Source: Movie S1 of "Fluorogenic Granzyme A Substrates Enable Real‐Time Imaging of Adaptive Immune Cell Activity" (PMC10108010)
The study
The authors design near-infrared probes that are dark until cut by active granzyme A (GzmA), a protease used by cytotoxic lymphocytes, and test them in enzyme assays, lysates, sera and live cells.

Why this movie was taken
To try the mouse GzmA probe in a live co-culture together with a granzyme B (GzmB) probe. Mouse CD8+ T cells with the OT-I receptor, which recognises the SIINFEKL antigen, were labelled with CellTracker Orange (red) and mixed with SIINFEKL-treated mouse EL4 cancer cells, which carry no dye of their own. The medium contains compound 10 (3 µM, magenta, GzmA activity) and probe H5 (2.5 µM, green, GzmB activity). The grey background is probably transmitted light (not stated). Single panel, time-lapse fluorescence microscopy, stated as one frame every 2 min; a small clock is printed at lower right and a scale bar, apparently 5 µm, at lower left.

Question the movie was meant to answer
Do the GzmA and GzmB signals change during the co-culture, and if so in which cells and when relative to each other?

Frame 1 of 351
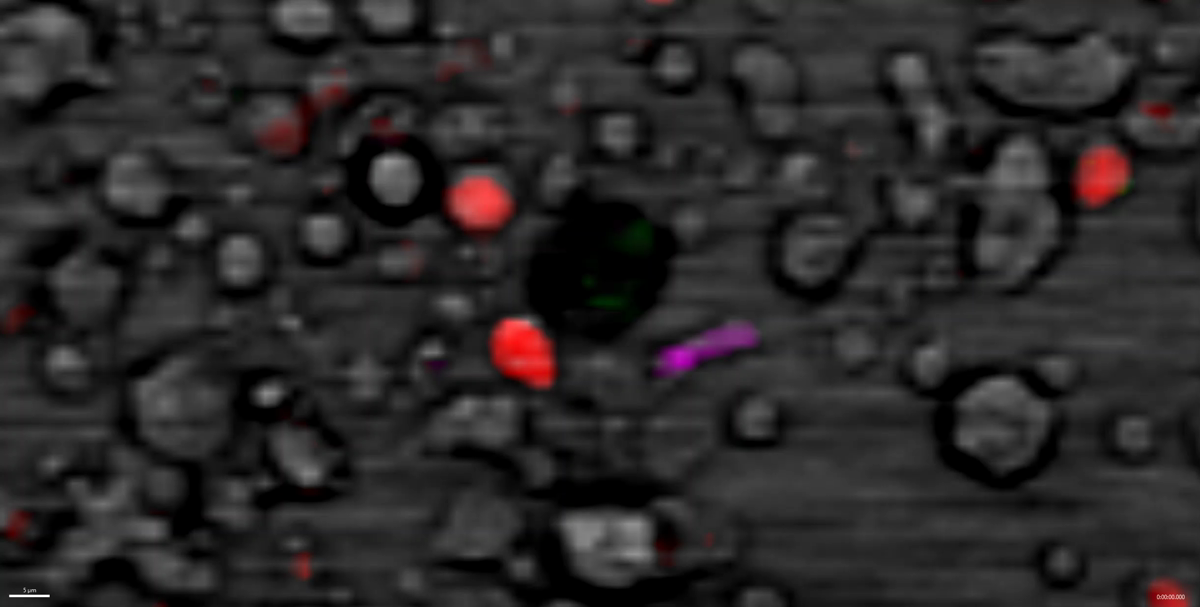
OT-I CD8+ T cells have been mixed with EL4 lymphoma cells, which should display SIINFEKL on the MHC class I molecule H-2Kb. From other work, when the OT-I receptor binds this complex the T cell polarises its lytic granules to the contact and releases perforin, which lets granzymes enter the target cytosol. GzmB promotes caspase activation there; GzmA, a tryptase, cuts other substrates. Each probe lights up only once cleaved, so the signals report enzyme activity rather than granzyme amount. In an earlier OT-I/EL4 co-culture the same GzmB probe started dark and rose gradually inside targets as synapses formed [PMC9061857], which is the pattern to look for here.

At this starting point the system is close to baseline. A few compact T cells retain strong CellTracker; two lie beside a large, dark, rounded body, probably an EL4 cell, and another, with a thin GzmB-probe edge, touches or nearly touches unlabelled cells. Closeness alone does not prove a synapse. The dark body carries only faint patches of GzmB-probe signal, which could be early activity or background. The unlabelled cells show almost no GzmA-probe signal. The one strong source is a thin rod matching no cell outline, more likely debris or probe aggregate than a cell with active GzmA. Smaller CellTracker-positive pieces are probably T-cell fragments or out-of-focus cells, and the varied unlabelled bodies may include dying cells.

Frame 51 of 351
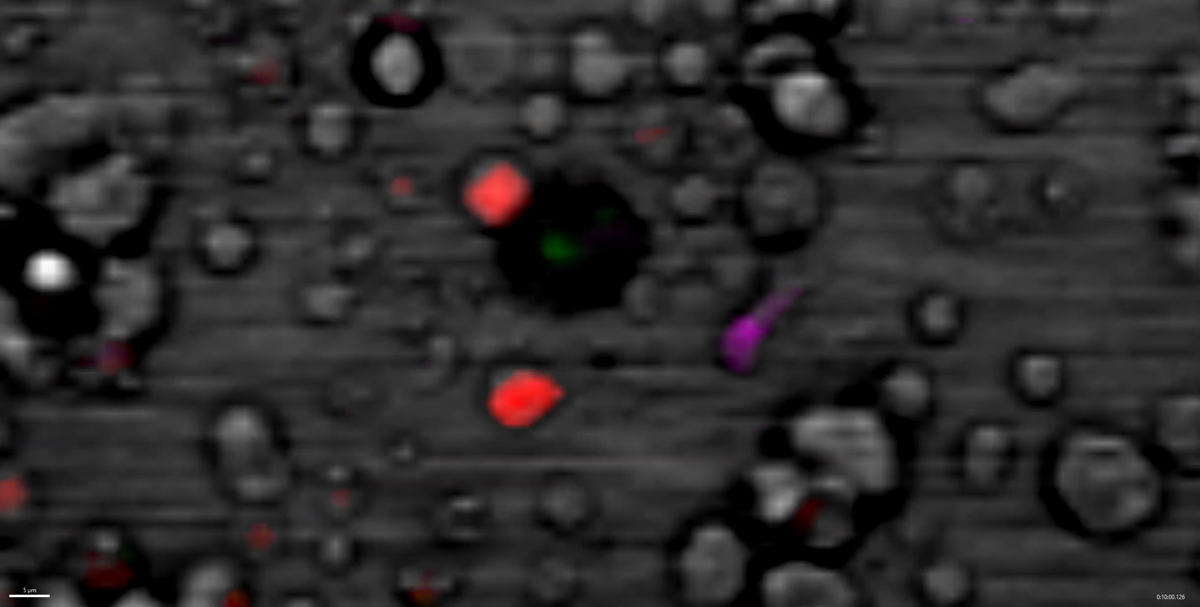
Two T cells are changing partners over about ten minutes by the movie clock. The lower one leaves the dark, rounded probable EL4 cell early and then stays apart, with a tapered outline that suggests a polarised, motile cell. The upper one closes its gap and presses against that body by the end. This could be the start of an antigen-driven contact, but chance collision is possible, and granule release cannot be seen here.

The GzmB-probe signal inside the body fades almost completely, then returns as a small patch, now on the half nearer the T cell. It was present before contact and remains weak, so it does not yet show granzyme delivery. GzmA-probe signal there is only a faint flicker, so no order of activation can be read.

The bright GzmA-probe rod pivots and reshapes into a thick head with a thin tail. It is therefore more flexible than a rigid aggregate, perhaps a cell fragment or an elongated cell, so my debris reading is less secure.

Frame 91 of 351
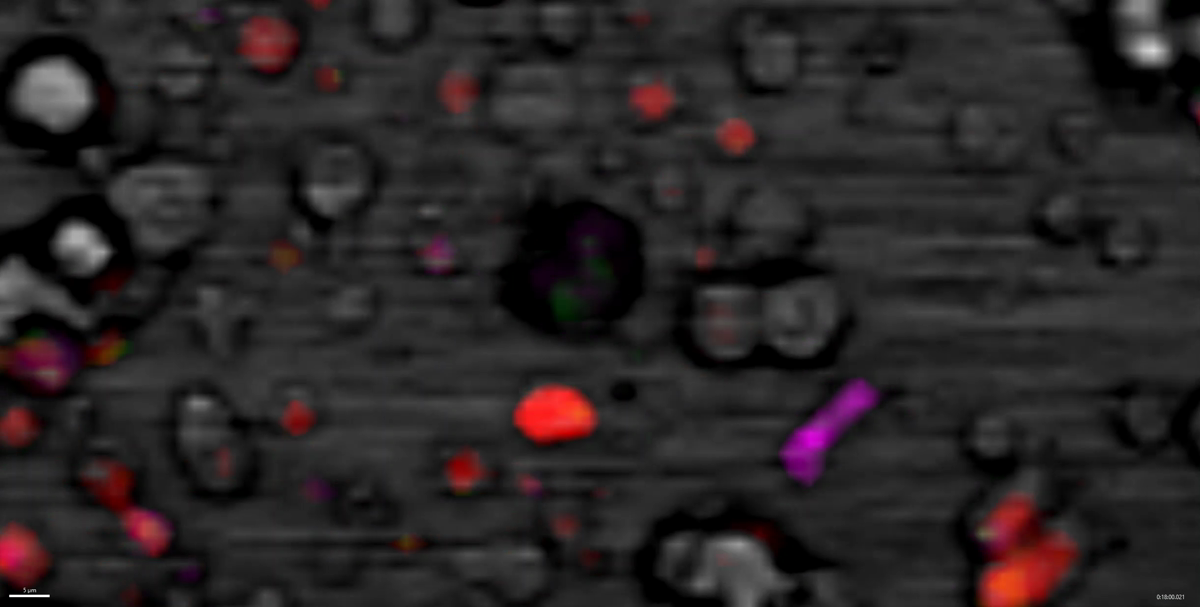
Over about eight minutes by the movie clock, granzyme activity becomes visible in more CellTracker-positive cells. T cells near the lower edges now show patches of GzmB-probe signal, some with GzmA-probe signal, and a mixed object at the left edge carries both. The T cell that stayed apart, the brightest in CellTracker, gains only a faint GzmB-probe edge, so simple spillover from CellTracker is unlikely. Active granzymes inside T cells are possible, though in an E0771 co-culture this GzmB probe stained the cancer cells and not the T cells [PMC9061857]. Many CellTracker-positive bodies appear together late on, so cells arriving, settling or coming into focus could explain much of the rise; no order can be read.

The upper T cell stays against the dark body for several minutes, dims and is then lost from view, probably by leaving the plane. Inside the body, weak GzmA-probe signal builds and spreads over all four time points, while the GzmB-probe patch vanishes during contact and returns only at the end, on the opposite half. That weakens my hint of GzmB delivery at the contact; the slow GzmA rise could be real activity or the body coming into focus. The GzmA-probe rod touches an unlabelled clump and separates without lighting it up, so it shows no transfer of activity.

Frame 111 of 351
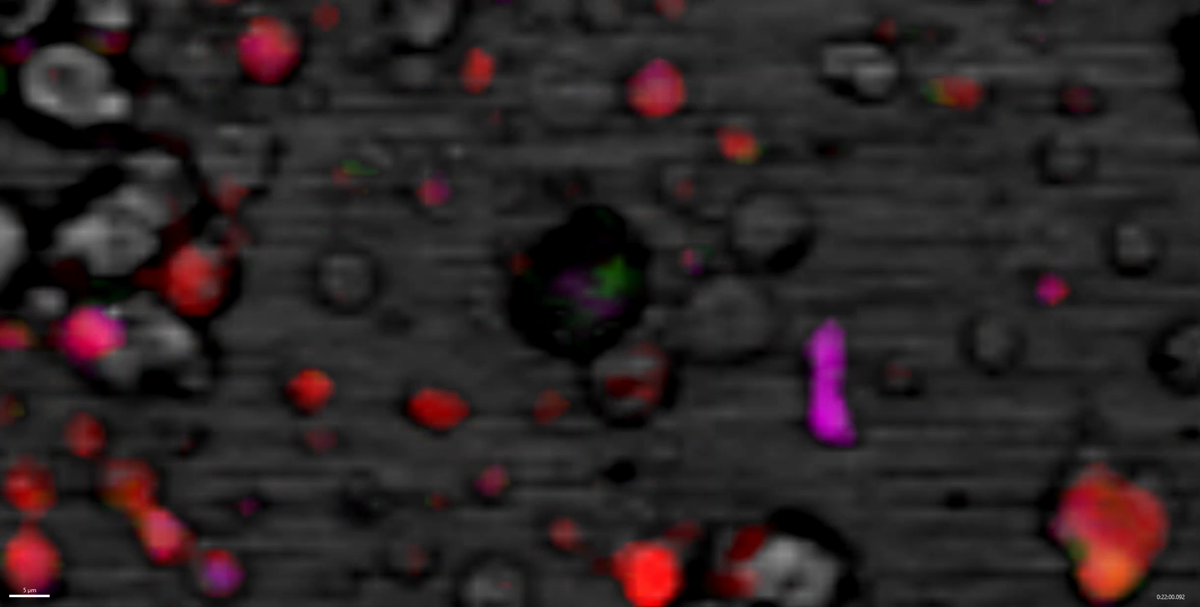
The OT-I T cells, more than the unlabelled cells, now carry the protease signals. Over about four minutes by the movie clock, GzmA-probe signal overlaps CellTracker in several T cells, including two near the upper edge and one against the clump at the left, while GzmB-probe signal stays patchier. Active enzyme in T-cell granules could explain this. CellTracker often brightens too, as the small bodies lose their pale-centred look, so the focal plane is probably passing through them; this does not show GzmA activating first.

The lower-right T cells pack into one compact body with a persistent GzmB-probe patch, probably a cluster or an activated cell. Other T cells press against unlabelled clumps without lighting them up.

The dark body's GzmB-probe signal nearly fades, then returns as a brighter patch, while weak GzmA-probe signal stays inside it at both time points. The GzmB flicker argues against steady delivery of that protease; the fainter, more persistent GzmA signal remains undecided. An unlabelled cell bearing CellTracker streaks settles against the body; the streaks could be acquired T-cell membrane or an overlapping T cell.

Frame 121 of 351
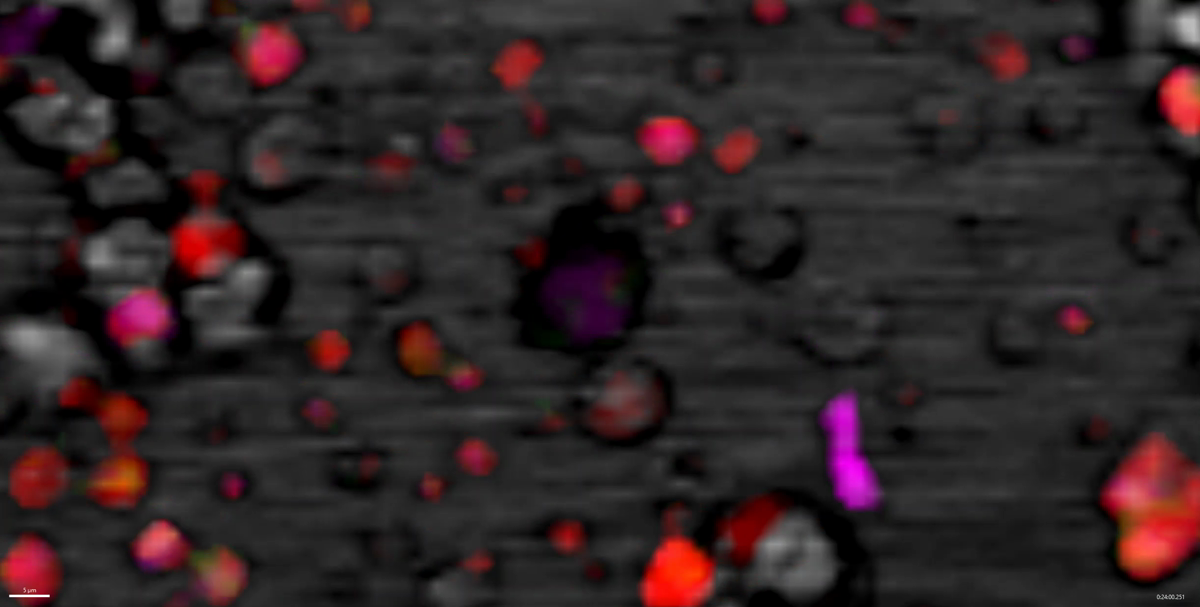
OT-I T cells keep hold of the unlabelled clump at the left over this single two-minute step of the movie clock. One now sits wedged between unlabelled cells, and its GzmA-probe-positive neighbour stays in the clump, while the unlabelled cells around them remain nearly dark in both probes. This fits lasting, possibly antigen-driven contact, with any active enzyme still mostly on the T-cell side. Near the lower edge, CellTracker signal forms a compact cap on an unlabelled cell, as a T cell flattened against its target would, again without clear probe signal in that cell.

The dark body loses its GzmB-probe patch while its GzmA-probe signal, weak but present inside for about ten minutes, roughly doubles and fills most of the interior; a small CellTracker-positive body sits at its edge. A gradual build-up is what delivered GzmA could produce, but the body may also be coming into focus along with the rest of the field. GzmB patches came and went earlier, so neither delivery nor an order is shown.

The lower-right T cells change from a rounded to an angular outline, probably by active crawling within a cluster.

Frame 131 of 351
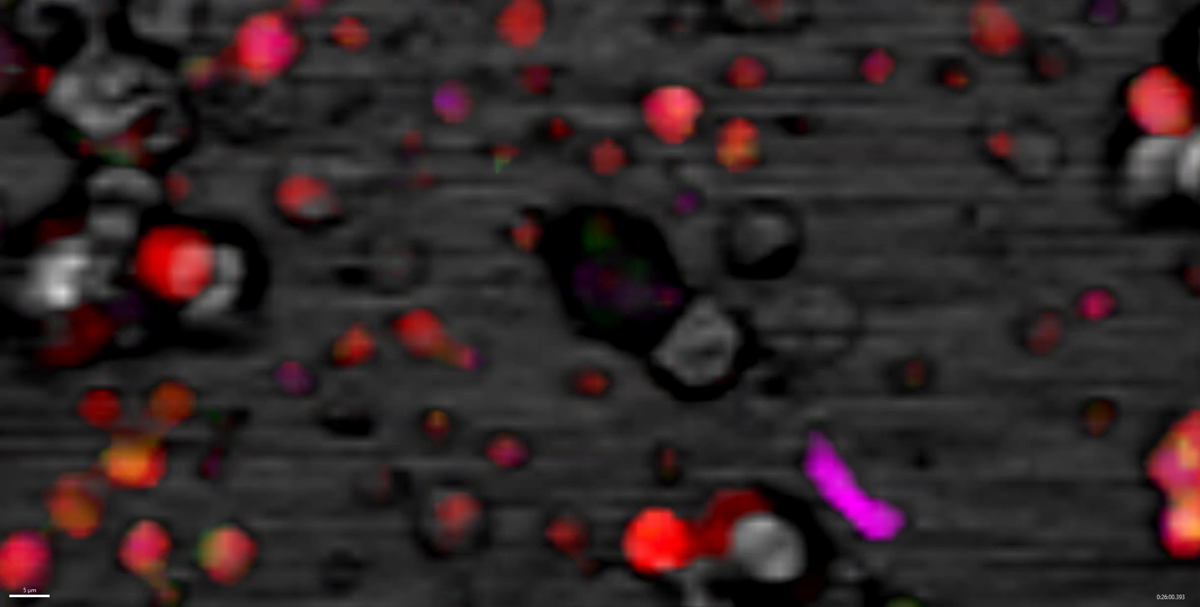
OT-I T cells keep or extend their contacts over this two-minute step, while the probable EL4 cells still gain no lasting probe signal. In the left clump, the wedged T cell stays pressed against unlabelled cells. Its GzmA-probe-positive neighbour is gone from its place, leaving only a dim CellTracker body and a faint GzmA-probe patch, so it probably moved or left the plane. Near the lower edge, the CellTracker cap persists on its unlabelled partner as a second, brighter T cell meets it, perhaps two T cells engaging one target.

The dark body's broad GzmA-probe signal breaks into weak patches beside a faint GzmB-probe patch, which weakens the case for delivery. An unlabelled cell now abuts it; if this is the streaked cell seen earlier, the lost streaks favour an overlapping T cell over acquired membrane.

In the lower-left T-cell group, GzmB-probe signal is somewhat broader. This fits enzyme activity within T cells, but movement or focus could explain it, and no order emerges.

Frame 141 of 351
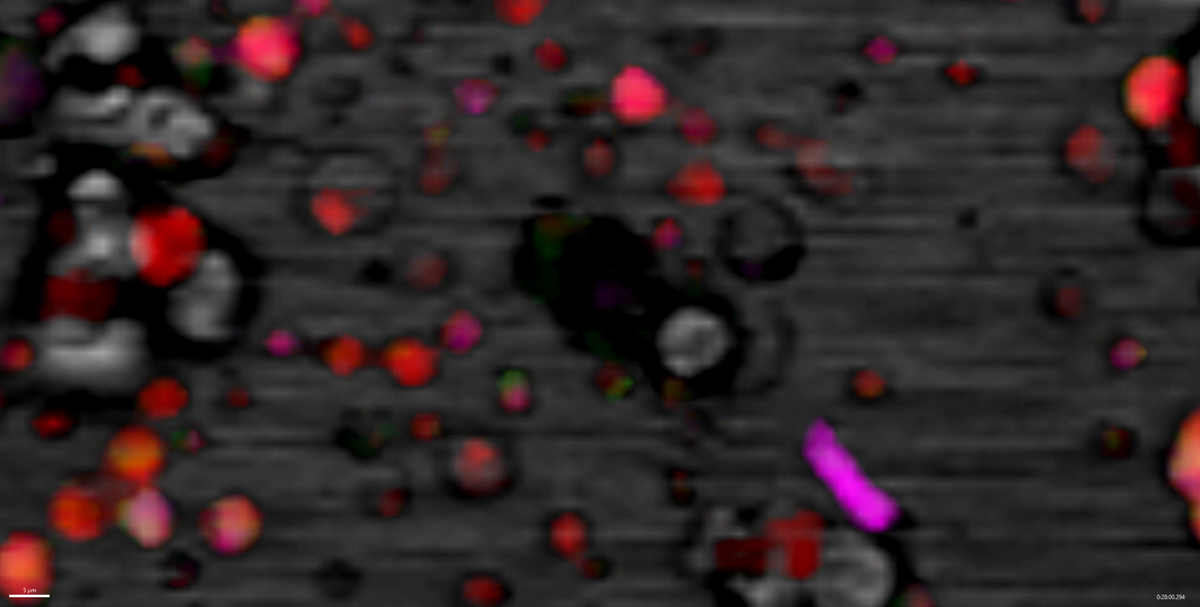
OT-I T cells rearrange around their partners over this two-minute step of the movie clock, and probe signal still stays mostly with CellTracker-positive cells. In the left clump, the wedged T cell keeps its place and a dimmer CellTracker body below it now sits squarely between unlabelled cells, consistent with lasting or multiple contacts. Near the lower edge, the brighter T cell is gone from its spot, while angular CellTracker patches lie across the unlabelled cells. The T cell may have crawled onto them or left the plane, so two T cells engaging one target is now less certain.

The unlabelled cell against the dark body changes from angular to compact and round. Early death could do this, but so could de-adhesion or a focus shift, and it gains no clear probe signal. The dark body's own signals shrink to faint traces, again unlike sustained granzyme delivery.

In the lower-left group, one T cell's GzmB-probe signal gives way to a more GzmA-like mix, while a neighbour appears to carry both. Cell movement could explain this, so it sets no order.

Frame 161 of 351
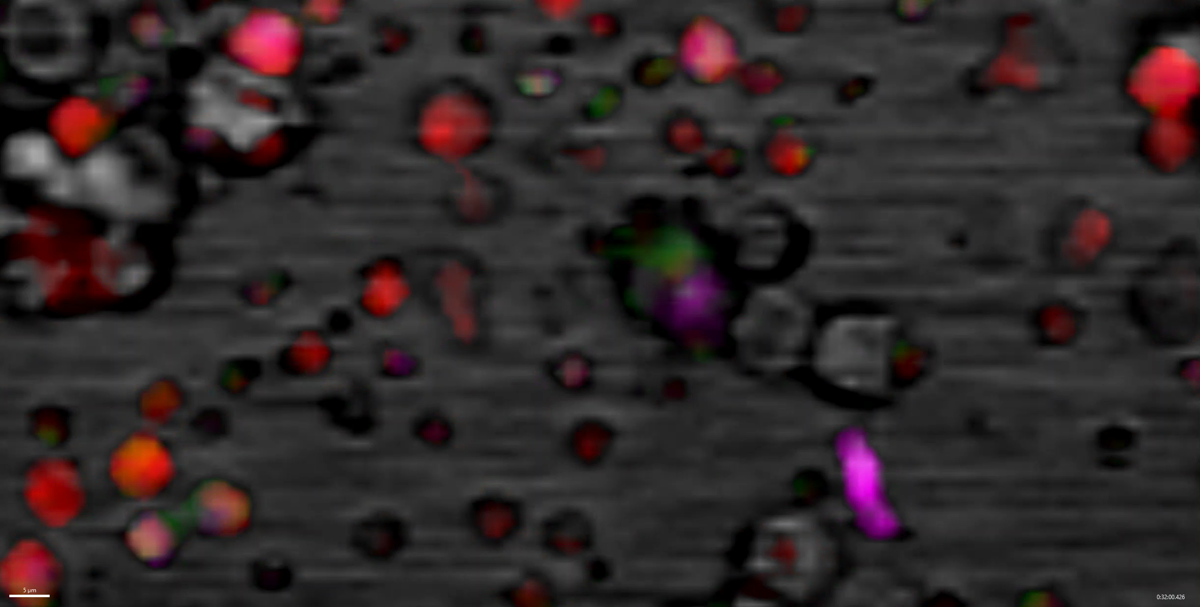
Granzyme activity jumps in the dark, probable EL4 body within one two-minute step and holds through the next, the strongest signal there so far. Over four minutes by the movie clock, faint traces become mixed GzmA- and GzmB-probe patches, then two mostly separate neighbouring zones. Both signals jump in the same step, so no order emerges from it. Separate zones could mean distinct compartments or two overlapping cells, and no CellTracker-bright T cell is pressed there as a visible source, so delivery remains a guess. So sudden a rise could also be the body coming back into the focal plane after the previous dim time point.

The unlabelled cell beside it turns angular again, and a similar angular cell later sits farther away. This favours reversible shape change over the early death I suggested.

In the left clump, the wedged T cell rounds up and then leaves its place. A T cell with a GzmB-probe edge now sits on top, possibly the same one, while dim CellTracker spreads over the lower cells without clear probe signal. Elsewhere, a T cell trails a thin CellTracker-positive strand, probably a uropod or membrane tether of a crawling cell.

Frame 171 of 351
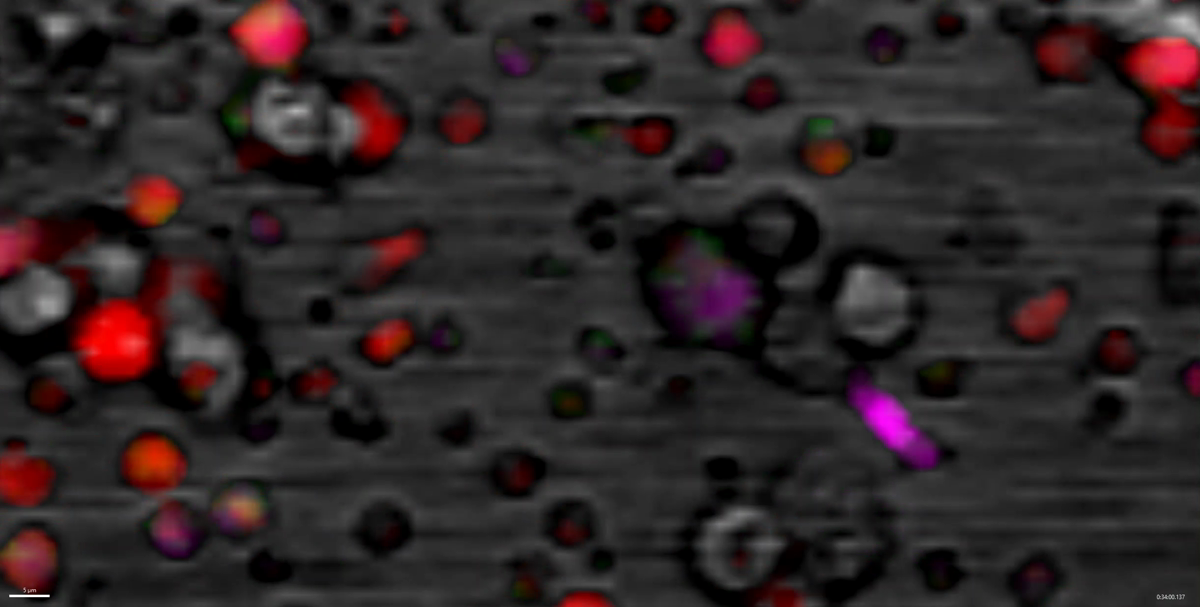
OT-I T cells are gripping unlabelled, probable EL4 cells more closely over this two-minute step of the movie clock. In the left clump, a large, round, CellTracker-bright T cell now sits among several unlabelled cells, while the T cell with a GzmB-probe edge lies apart above them. Near the top, an unlabelled cell gains a CellTracker-positive T cell moulded against one side, as in a synapse. The strand-trailing T cell may have moved there, or the dim cell left near its old position may be it. A GzmB-probe patch lies on the target's opposite edge, so it does not show delivery at that contact.

In the dark body, GzmA-probe signal strengthens again and broadens through the interior, while the separate GzmB-probe zone is lost except for specks at the rim. Some GzmB signal may remain under the GzmA signal, since the two overlaid look pale rather than distinct. The two probes thus part company here, but this sets no order: cleaved probe would have to leak, or the cell turn or shift focus, to fade so fast. Its neighbour, angular before, is now probably the round cell farther off, again fitting reversible shape change.

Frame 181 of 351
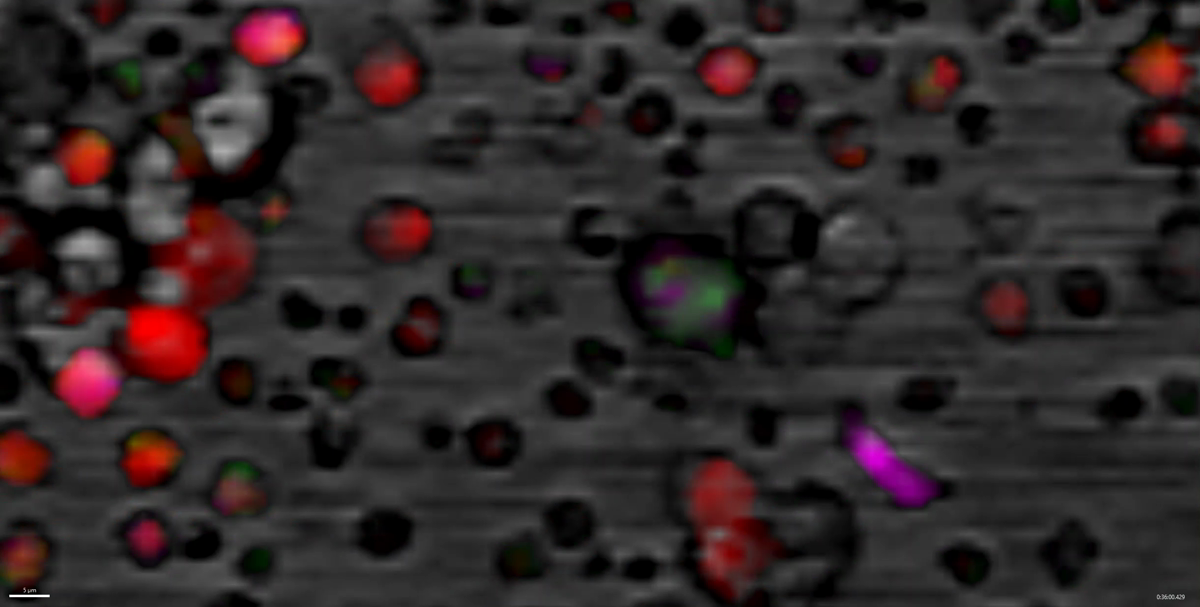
OT-I T cells are redistributing among the probable EL4 cells over this two-minute step of the movie clock. The upper synapse-like contact does not last: the unlabelled cell now lies against the left clump without its moulded T cell, keeping only a thin CellTracker film with some GzmB-probe signal. A round T cell a short distance away may be its former partner, so I probably called that contact a grip too early. In the clump, the bright T cell stays engaged, a broader, dim CellTracker-positive cell spreads against unlabelled neighbours, and a GzmA-probe-positive T cell joins below. Near the lower edge, two T cells now press on or overlie an unlabelled cell. None of these targets clearly lights up.

The dark body's GzmB-probe signal returns broadly across its interior, leaving GzmA-probe signal distinct at one side and the rim. GzmA has probably not gone from the interior, because overlapping signals look pale, as the centre does here, though transmitted light could add to that. GzmB returning over persistent GzmA, or a turning cell, fits better than one protease replacing the other. The round cell nearby turns pale and ghost-like; lysis is possible, but so is defocus.

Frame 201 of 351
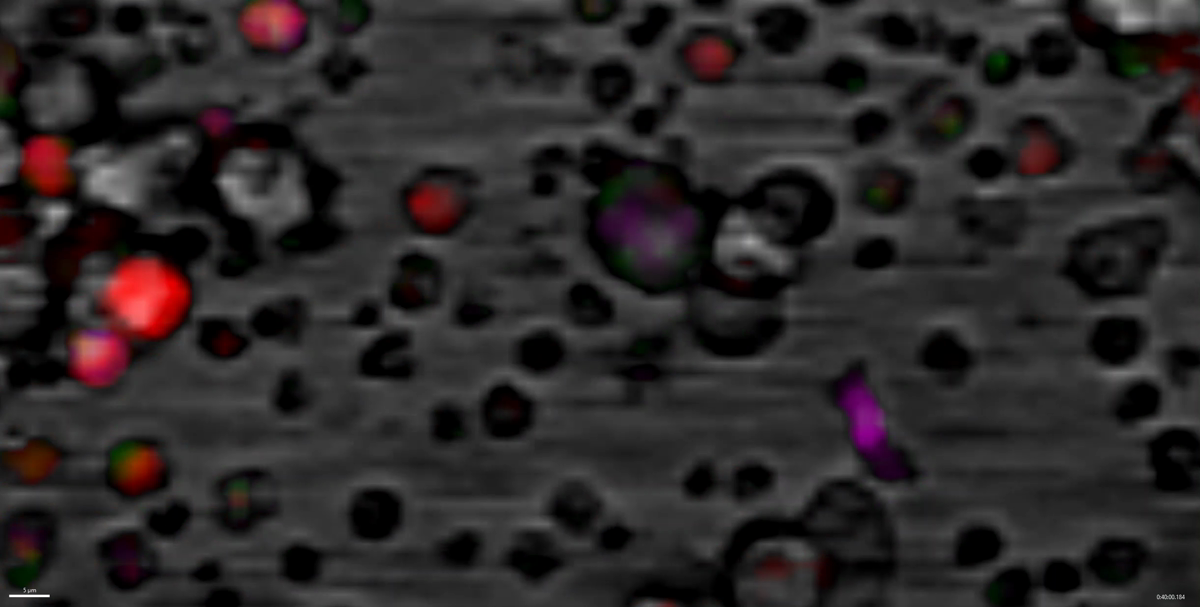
OT-I T cells keep swapping partners over these four minutes of the movie clock, but one pair in the left clump is stable: the CellTracker-bright T cell and its GzmA-probe-positive neighbour stay together while the broad, dim T cell above them disappears. Near the lower edge, the two T cells give way to a round unlabelled cell with a CellTracker streak across it, which persists. This could be T-cell material taken up by the target or a T cell lying over it, and no clear probe signal accompanies it.

The dark body rounds up, with GzmA-probe signal dominating its interior and GzmB-probe signal at its rim, then dims somewhat. It has now kept both signals for about ten minutes, longer than any earlier flicker, with GzmB the more changeable in place; this is lasting signal in one body but still gives no activation order. Beside it, refractile cells reappear where I saw a ghost, making lysis less likely than defocus.

In a small lower-left T cell, CellTracker fades more than GzmA-probe signal, which argues against simple spillover there.

